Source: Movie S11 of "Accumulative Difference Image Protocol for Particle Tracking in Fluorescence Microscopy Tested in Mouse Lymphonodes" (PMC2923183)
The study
The authors wrote software that finds small bright objects in noisy fluorescence movies and follows them without assuming how they move. They test it on nanoparticles in cultured cells and on lymphocytes in mouse lymph nodes.

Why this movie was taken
It is a test on human lung epithelial cells (called A30 in the methods) given solid lipid nanoparticles carrying a coumarin dye. Grey levels show coumarin fluorescence (brighter is whiter); the authors think the bright spots are likely endosomes holding many particles. The coloured track is drawn by the software for one chosen spot, target 11. Colour codes the time at which each pixel was occupied (jet scale, blue early to red late). The first 220 frames carry only the first half of the track, the second 220 only the second half, each using the full colour scale. Single panel, about 440 frames; the methods give 0.85 s per frame. No clock or scale bar; the related figure shows a 22 × 22 µm field, but whether this movie has the same crop is unsure.

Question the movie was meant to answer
How does the chosen spot move over time among its neighbours, and does the drawn track follow it?

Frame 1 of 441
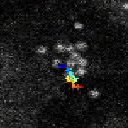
Lung epithelial cells take up solid lipid nanoparticles, probably by endocytosis, and the coumarin the particles carry makes the loaded compartments fluoresce. The authors read each spot as a likely endosome packed with many particles. In other cells, such vesicles jiggle within the crowded cytoplasm, pause on cytoskeletal tethers, and make directed runs when dynein or kinesin pulls them along microtubules; they also meet, fuse and mature toward lysosomes. This movie asks which kinds of movement one vesicle, target 11, makes among its neighbours, and whether the software can keep its identity.

Uptake has already happened: roughly ten loaded compartments are visible, most gathered in a loose group and a few lying apart. Several nearly touch, so tethering, fusion or simple overlap in projection cannot be told apart. The faint haze between them could be dye in cell membranes, out-of-focus vesicles or autofluorescence.

One still frame shows no motion, but the track drawn ahead of time predicts it. Its early end abuts a vesicle at the group's edge, probably target 11, and its path bends past the group toward an isolated vesicle over about three minutes, if the 0.85 s interval applies. That suggests net displacement with turns and local lingering, not one straight run.

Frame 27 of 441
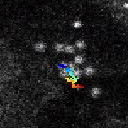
The loaded compartments rearrange individually over about 22 s. At the group's lower edge, one vesicle keeps close to its inner neighbour at first, then moves outward past the vesicle below it, most quickly midway through the interval, and ends clearly separated. That neighbour follows only partway, so the close contact noted earlier had not fused these two. The upper trio barely changes places, while the outlying vesicle beside it drifts the other way. Such unequal movements argue against stage drift or flow of the whole cytoplasm. The outward step could be a short motor-driven run on a microtubule, though release from crowding or a tug from the cytoskeleton would look similar.

Target 11 has left its starting side and seems to have slipped under the early end of the drawn track, as predicted. A second vesicle, already visible just below before the target disappeared from view, makes its identity uncertain: the compartment now seen there may be that neighbour.

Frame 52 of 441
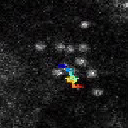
The loaded compartments keep moving by different rules about 21 s on. The isolated vesicle above the group barely shifts for the first half, then steps sideways by roughly its own width, fastest at the start, a stop-and-go pattern that fits brief motor engagement, though a cytoskeletal tug could also do it. The vesicles along the opposite flank from the drawn track's start shift by smaller amounts in a similar direction, while the upper pair and its outlying neighbour stay put. That suggests a local shared movement, perhaps of the cytoskeleton they are tethered to, rather than stage drift.

Next to the track, the ambiguous vesicle lingers, then dips and moves outward, away from the drawn path. This favours it being the neighbour, with target 11 hidden beneath the track, but a tracking swap remains possible. The vesicle on the track's other side fades from view late; it may have slipped under the overlay or left focus, so its loss is not evidence of fusion.

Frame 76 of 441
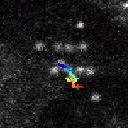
Two loaded compartments draw together over about 20 s. The vesicle just below the upper row descends by about its own width while its lower neighbour barely moves, leaving the two side by side. They briefly look joined but resolve again, so this shows approach or overlap, not fusion. The lowest vesicle moves the other way, away from the group, while the upper row shifts only slightly. Such opposed movements fit individual motor engagement or tethering better than cytoplasmic flow, though confined jiggling could contribute.

The fastest mover crosses beneath the track. Within about 6 s, a vesicle slides out from under the path's middle on the far side and comes up against the ambiguous vesicle, which hops upward by more than its own width at the same time; the two then rest one above the other. The newcomer's signal shows first on the path's edge and then clear of it, so this was arrival, not fission, and it is probably the vesicle that slipped under the path earlier. The paired timing could mean that one pushed the other, or that both were pulled along neighbouring filaments. Target 11 probably stays at the path's early bend and shifts little, with signal on both sides of the path there, while another vesicle lies under the next section.

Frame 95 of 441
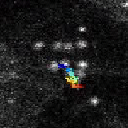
A closely paired set of loaded compartments beside the track turns about itself while staying together. Over most of these 16 s or so, the two vesicles lie side by side with signal bridging them. In the last 5 s or so, the outer vesicle swings up and inward while the inner one dips, leaving them stacked and partly resolved. Staying adjacent through the turn fits tethering, or one motor pulling one partner against a shared filament, but chance crowding would look similar; persistence of two spots argues against complete fusion.

The vesicle on the track's opposite flank also rises late, perhaps through shared cytoskeletal movement. The isolated upper vesicle descends toward the group, the lowest moves farther away, and the upper row barely shifts, so whole-stage drift cannot explain this.

The dipping partner comes to abut the path section the time code assigns to about now. That could place it beside a hidden target 11, making identity confusion possible.

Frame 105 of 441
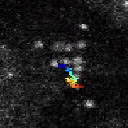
The stacked pair of loaded compartments beside the track now travels together. After holding nearly still for the first few seconds, both shift up and inward toward the vesicle over the track's early end, drawing slightly closer but still resolving as two. Their matching direction strengthens the idea of a shared tether or filament over chance crowding, and might reflect one motor-driven load or cytoskeletal drag. The two vesicles flanking the track's early end rise a little only at the end, which fits a weak local pull.

Meanwhile, the lowest vesicle starts a steady inward and downward shift midway through, and the isolated upper one wavers, then backs away from the group late, reversing its earlier approach. The upper row stays put, as expected for independently held vesicles.

The lower partner retreats from the path section assigned to now, against the track's direction, so it is probably a neighbour. Faint signal left beside that section may be target 11, still largely hidden.

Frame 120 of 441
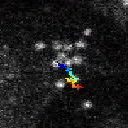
The stacked pair of loaded compartments comes apart. The two draw together until their signals nearly join, then within about 4 s the lower partner slides inward to the track's early end and stays there while the upper one barely shifts. This rules out complete fusion and weakens my earlier idea of a lasting shared tether; a brief motor run or release from crowding fits better. The vesicle above the track's early end shifts upward and stays beside the newcomer, perhaps displaced by it.

Meanwhile, a vesicle emerges from beneath the track's later section and moves steadily sideways, away from the path, until it stands clear. As it goes, coumarin signal stays beside the path's middle section, where the time code puts target 11 now. Two vesicles had therefore lain under the overlay next to each other: the one leaving is a neighbour, and target 11 probably stays behind almost in place. Their parting shows how little one vesicle's run disturbs another a width away, as expected when each is pulled or tethered separately.

The isolated upper vesicle holds, then steps down and outward in the last few seconds, while the upper row stays put: stop-and-go again, not drift.

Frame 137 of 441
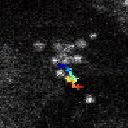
The vesicle that had emerged from beneath the track reverses course and runs back toward the group. It covers more than half the distance in the first 2.5 s or so, slows over the next few seconds, then jiggles in place for the rest of the roughly 14 s interval. A fast run ending in a stall fits motor transport along a filament followed by tethering or crowding. The earlier outward move and this return could mean opposing motors, a motor letting go, or elastic recoil. It now lies beside an earlier section of the path and has moved against the track's direction, which again marks it as a neighbour. Target 11 probably stays under the path's middle bend, shifting sideways there by about its own width late in the interval.

The lowest vesicle barely moves until the last 2–3 s, then steps toward the group, while the isolated upper one dips inward before heading away. The upper row holds, so these starts and stops remain individual.

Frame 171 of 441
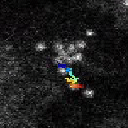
Target 11 probably pauses and then steps along the path, as expected of an endosome alternating between tethering and brief motor pulls. For the first 20 s or so, coumarin signal stays beneath the path's middle bend; within the next 9 s it fades there and strengthens under the section beyond, spilling out just below it. The time code assigns these sections to about these moments, so the software appears to be following the target, and my worry about a swap is weakened. Cytoskeletal drag could produce the same step.

The neighbour beside the track first slips away by a fraction of its width, then returns over 15 s or so to the early end and stays there. That resembles a loose tether or crowded pocket more than a sustained run. The lowest vesicle creeps toward the path, slowing late; it stays separate from target 11. The isolated upper one jumps about with little net progress, and the upper row holds.

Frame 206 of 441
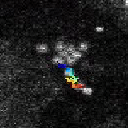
Target 11 is probably still advancing by short steps, and a second loaded compartment has come up against it. Over about 30 s, coumarin signal fades under the path's earlier bend and strengthens under its last section, where the time code puts the target now. This supports the software still following it.

The lowest vesicle closes in over the first 10 s, then lingers beside the path's end, its signal at times bridging to the target's. That could be tethering, endosome docking or overlap in projection; two spots remain partly resolved, so fusion is not shown, but identities could be swapped here.

The neighbour near the early end creeps steadily toward and partly beneath the path, revisiting ground target 11 covered earlier, perhaps along the same filament. The isolated vesicle runs outward in the first 10 s, then wavers with little further net progress, consistent with a brief motor run followed by tethering. Within the group, a few vesicles shift slightly and crowd together.

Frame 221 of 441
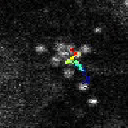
Target 11 and the compartment pressed against it separate, so their contact was brief tethering or overlap in projection, not complete fusion. A transient kiss with some exchange of contents, as late endosomes and lysosomes make in other cells [PMC5026700], would leave no mark with a single dye. For the first 4 s or so the two stay close. Then the outer vesicle leaves, moving steadily away from the group until a clear gap of more than its own width opens. This looks like a short motor-driven run, though release from a tether followed by cytoskeletal drag would look similar. Target 11 stays near the end of its path and shifts little, so the pull acted on one vesicle, not on the surrounding cytoplasm.

The overlay then switches to the second half of the track, uncovering target 11 right beside the new start. This supports the software's assignment, although a swap during the earlier contact remains possible. The switch also reveals the neighbour that had crept under the path as a single whole vesicle. The new path turns back into the group, predicting that target 11 will reverse, perhaps through opposing motors. The other vesicles barely move.

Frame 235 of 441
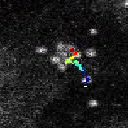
Target 11 turns back toward the group, as the new path predicted. It holds for about the first 4 s, then steps inward by nearly its own width within 3–4 s and settles at the path's earliest section, where the time code puts it. This hold, step and hold fits release from a tether and a brief motor pull, though cytoskeletal drag could do the same. Its former contact partner stays behind and creeps slightly farther away, so the two really are independent. The small bar left at the old position is a fixed mark, not a fragment shed by fission.

The vesicle below the group moves steadily inward by somewhat more than its own width and ends against a group member, still resolved from it: contact or overlap, not fusion. On the opposite flank, another vesicle drifts outward, faster late, and the isolated upper one wavers before edging inward. These diverging movements again argue against whole-cytoplasm flow.

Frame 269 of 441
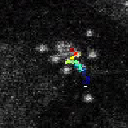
Target 11 leaves its resting place and runs back toward the group, the strongest support so far for the software's assignment. It holds at the start of the path for about 10 s, then within the next 5 s advances along the following section, and by about 5 s later its coumarin signal has left there too. Only faint signal remains beside the path's next bend, where the time code puts it now, so it is probably hidden underneath. A pause followed by a directed run fits tether release and motor pulling along a microtubule.

Its former contact partner reverses as well, moving inward by about its own width in the first 10 s and then mostly holding. Because it moves before target 11 does, the two are not simply linked, though they could share a filament or feel cytoskeletal drag.

The vesicle touching the group's lower member creeps away toward the path and stands clear, so that contact was not fusion. The upper row barely moves.

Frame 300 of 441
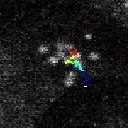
Target 11's former contact partner runs back to the group and meets another loaded compartment. It covers almost half of its route in the first 4 s or so, slows near target 11's old resting place, then turns away from the drawn track. If the 22 µm crop applies, the fast phase is about 0.4 µm/s, plausible for motor transport along a microtubule; the turn could be a change of filament or cytoskeletal drag.

The vesicle below the group barely shifts at first, then moves outward as the runner arrives. By about 18 s the two form an elongated pair, which stays together and tilts over the last 8 s. That fits tethering or docking, but the pair remains about two vesicles long, so fusion is not shown and overlap is possible.

Target 11 probably advances slowly: faint coumarin signal fades beside the earlier bend and strengthens beside the next section, roughly as the time code predicts. The upper row holds, so the run was individual.

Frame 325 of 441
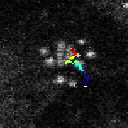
Target 11's former contact partner and the compartment it met separate, so their pairing was contact or overlap, not complete fusion. Over the first 11 s or so the two swing round from end-on to side by side while a gap opens between them. They stay near each other for several seconds, then the one nearer the track dips, widening the gap. Circling while close fits a loose tether or crossing filaments, but each being pulled separately would look similar.

The isolated upper vesicle lunges toward the group, falls back within seconds, then lunges again, as if held elastically or tugged by opposing motors.

Target 11 probably reverses and recovers. Coumarin signal moves back along the path by about one vesicle width within 4–5 s, rests there for about 5 s, then returns to the central bend late, about where the time code puts it. Such a backward step between two inward moves fits opposing motors or elastic recoil better than one motor running steadily.

Within the group, signal extends downward late into a banded column; the vesicles have probably crowded together, but the banding may come from scanning, so it does not show fission.

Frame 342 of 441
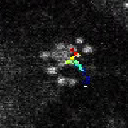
Target 11 probably resumes its inward advance. For the first few seconds coumarin signal still sits beside the path's central bend, where it had returned; about 7 s in, it fades there and appears in the next gap along the path, where it stays. That matches the time code and fits another pause and short motor pull, though target 11 is still mostly hidden.

On the group's lower outer flank, a vesicle descends by about its own width, fastest in the first few seconds and then creeping. Its signal briefly bridges to an inner neighbour, then separates, so this was contact or overlap, not complete fusion. The former contact partner and the vesicle it had swung around stay almost level with each other, and their signals join at times without either one moving far, as expected if a loose tether or crowding keeps them close.

The isolated upper vesicle springs outward and returns within several seconds, while the one below it holds, then steps up abruptly. The group's banded column breaks back into spots, favouring a scanning effect or passing overlap.

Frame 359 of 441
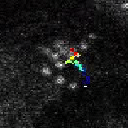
Two loaded compartments on the far side of the track meet and split, so this was again contact or overlap, not complete fusion. The isolated vesicle and the one beneath it close over about 12 s into a single elongated signal. Within the next 2.5 s one springs outward by about its own width while the other stays near the group. At about 0.6 µm/s, if the 22 µm crop applies, that fits a motor run or elastic release, but which partner left is uncertain.

The former contact partner and its companion also part: the one nearer the track steps away in the first 2.5 s, then creeps farther. This weakens the tether idea. The flank vesicle drifts outward.

A vesicle just below the path's inner end dips away by about its width by mid-interval, then returns. It is a neighbour, not target 11: separate coumarin signal persists around the inner end and in the gap above it throughout, where the time code puts the target and where the track shows no dip. Target 11 probably holds there and begins to move up the path only in the last few seconds. The neighbour's out-and-back move beside a nearly still target again points to separate tethers or motors.

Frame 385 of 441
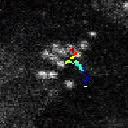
Two loaded compartments on the group's lower outer flank come together. The inner one, once paired with the vesicle nearer the track, moves toward its outer neighbour fastest in the first 3–4 s, then creeps into contact. In the last 8 s or so the outer one dips and moves outward while its partner rises slightly, leaving them level with bridged signal. A short motor run ending in a crowded or tethered contact would explain this; two peaks remain, so docking or overlap fits better than fusion.

Its former companion nearer the track barely moves, then steps inward late, so each vesicle changes partners independently. The isolated upper vesicle shifts a little farther out early and then holds, staying apart from the one below it.

Target 11 probably makes another short run and then pauses. Within the first 6 s or so, coumarin signal leaves the gap above the path's inner end and appears beside the red section farther along, where the time code puts the target; it stays there for the remaining 16 s. The vesicle below the inner end is still the neighbour that had dipped, holding its place. One moving while the other rests confirms that they are two vesicles.

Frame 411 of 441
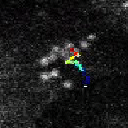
A loaded compartment at the group's inner edge leaves its resting place beside the track. It lingers for about 14 s, then within about 4 s its coumarin signal is gone from there. Signal strengthens just above the path at first, and by the end it fills a gap in the path itself, so the vesicle has probably slipped under the overlay. Focal loss or merging with a neighbour remain possible, and fusion is not shown. A pause then a quick step again fits tether release and a motor pull.

The group's outermost vesicle holds for about 11 s, then descends steadily by roughly its own width while its inner neighbour stays, so this is an individual pull. The lower pair holds together and, in the last 4 s, tips the opposite way. Two peaks persist, which favours a loose tether or crowding over fusion. The isolated upper vesicle waits, then steps toward the group only at the end.

Target 11 probably remains paused: signal persists beside the path's red section, where the time code puts it.

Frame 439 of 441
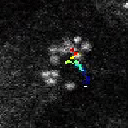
A loaded compartment leaves the group's outer edge and joins the lower pair. It creeps down for most of the interval, covers most of the remaining gap within about 3.5 s, then holds. As it arrives, the pair's outer member slides inward beneath its partner, leaving three resolved spots in a tight cluster. That fits a short motor pull ending in tethering or crowding, with the outer member perhaps displaced; fusion is not shown. Its former inner neighbour stays behind, so the pull was individual.

The isolated upper vesicle springs outward, recoils, springs out again, then runs past its nearly stationary neighbour to the group's upper edge. Opposing motors or elastic tethering could explain this reversal.

The vesicle that had slipped under the path crosses it. Its coumarin signal leaves the gap and, by about 10 s, stands on the far side beside the red section, close to where target 11 had paused. Target 11 probably creeps ahead of it, by less than its own width, to the path's endpoint at the edge of the crowded row, where the time code puts it and where signal flanks the overlay. The two come within about one vesicle width of each other, so a swap is possible, but they appear to stay separate.

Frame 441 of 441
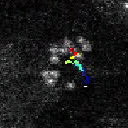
The vesicles mostly hold their places over these last 1.7 s or so, as expected when tethering or crowding confines them between pulls. The exception is the formerly isolated upper vesicle. After its run to the group's upper edge, it edges back by less than half its width toward the neighbour it had just passed, and their signals now bridge. Recoil on an elastic tether or confined jiggling would explain so small a return; two peaks remain, so fusion is not shown.

The three clustered vesicles stay together while the signal between them blurs and sharpens from frame to frame, which is within noise and does not show merging.

Target 11 probably rests at the path's endpoint, where coumarin signal flanks the overlay; the brighter signal beside the red section belongs to the vesicle that crossed under the path. About a dozen separate compartments can be counted, the same number as at the start, so no lasting fusion or fission is evident among them. Across the movie, they alternated pauses with short individual steps and reversals, fitting intermittent motor transport, though motors and filaments were never seen directly.

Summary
Lung epithelial cells hold coumarin nanoparticles in compartments, probably endosomes, loaded before filming began. These pause in a crowded cytoplasm, then step, run or reverse individually. In other cells, dynein and kinesin on microtubules produce such stop-and-go, two-way motion [PMC9845747]; here neither motors nor filaments were visible.

Over about 6 min, most of the upper row held while its neighbours moved. Target 11 travelled outward from the group by 187 s, some 6 µm if the 22 µm crop applies. Its bright contact partner separated from it at about that time. Target 11 then turned back by 199 s and left its resting place by 228 s. The former partner also ran inward by 254 s, reaching about 0.4 µm/s on the same scale. Target 11 stepped back briefly, resumed its inward advance, and probably ended beside the crowded row. Several meetings ended in separation, so they were not complete fusions, and about a dozen compartments could be counted at both start and end. By 373 s, three vesicles clustered on the lower flank and the isolated upper one had reached the group's edge.

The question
Largely answered. Target 11 moves outward, turns and comes back by pauses, short steps and at least one brief reversal, while its neighbours move independently. The drawn track follows it: coumarin signal flanks the path near the place the time code gives throughout, usually within about half a vesicle's width, and the authors' wide-field movie of the same cells, which carries no track, shows a vesicle there. The clearest stretches are frames 171–206, 221–235 and 269. Neighbours passed under or beside the path, including one that emerged by frame 120, one that dipped at 359 and one that crossed by 439, but these were separate vesicles. Several came within about one vesicle width of the target, so a swap cannot be strictly excluded, and the overlay still hides part of the target for most of this movie.

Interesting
1. Vesicles repeatedly touched and parted (frames 206–221, 300–325, 342–359). Loaded endosomes may tether briefly without being ready to fuse, kiss and exchange some contents as late endosomes and lysosomes do elsewhere [PMC5026700], or merely overlap in depth. I am confident that several pairs parted, but not that they truly touched. Two-colour particle loading with fast 3D imaging would test for content mixing.

2. The isolated upper vesicle lunged and recoiled (325, 342, 439), another reversed its run (120–137), and target 11 probably stepped back before advancing again (300–325). Opposing motors or elastic tethers could explain this; vesicles carrying only purified dynein and kinesin also pause and reverse [PMC10662051]. I am confident of the reversals, less so of the cause. Labelled microtubules, faster imaging, and separate nocodazole, dynein-inhibitor and actin-inhibitor treatments would separate the options.

3. Some distant vesicles ended nearer the group: the upper one reached its edge, and target 11 and its partner came back. Others left it for the lower flank, so net transport toward one organising centre is not shown. In the wide-field movie the group lies well away from a dark oval that is probably the nucleus, so moving toward the group need not mean moving toward the cell centre. Exchange between a resting group and its surroundings is a tentative alternative. Labelling the centrosome, lysosomes and cell borders and tracking many vesicles for longer would test it.

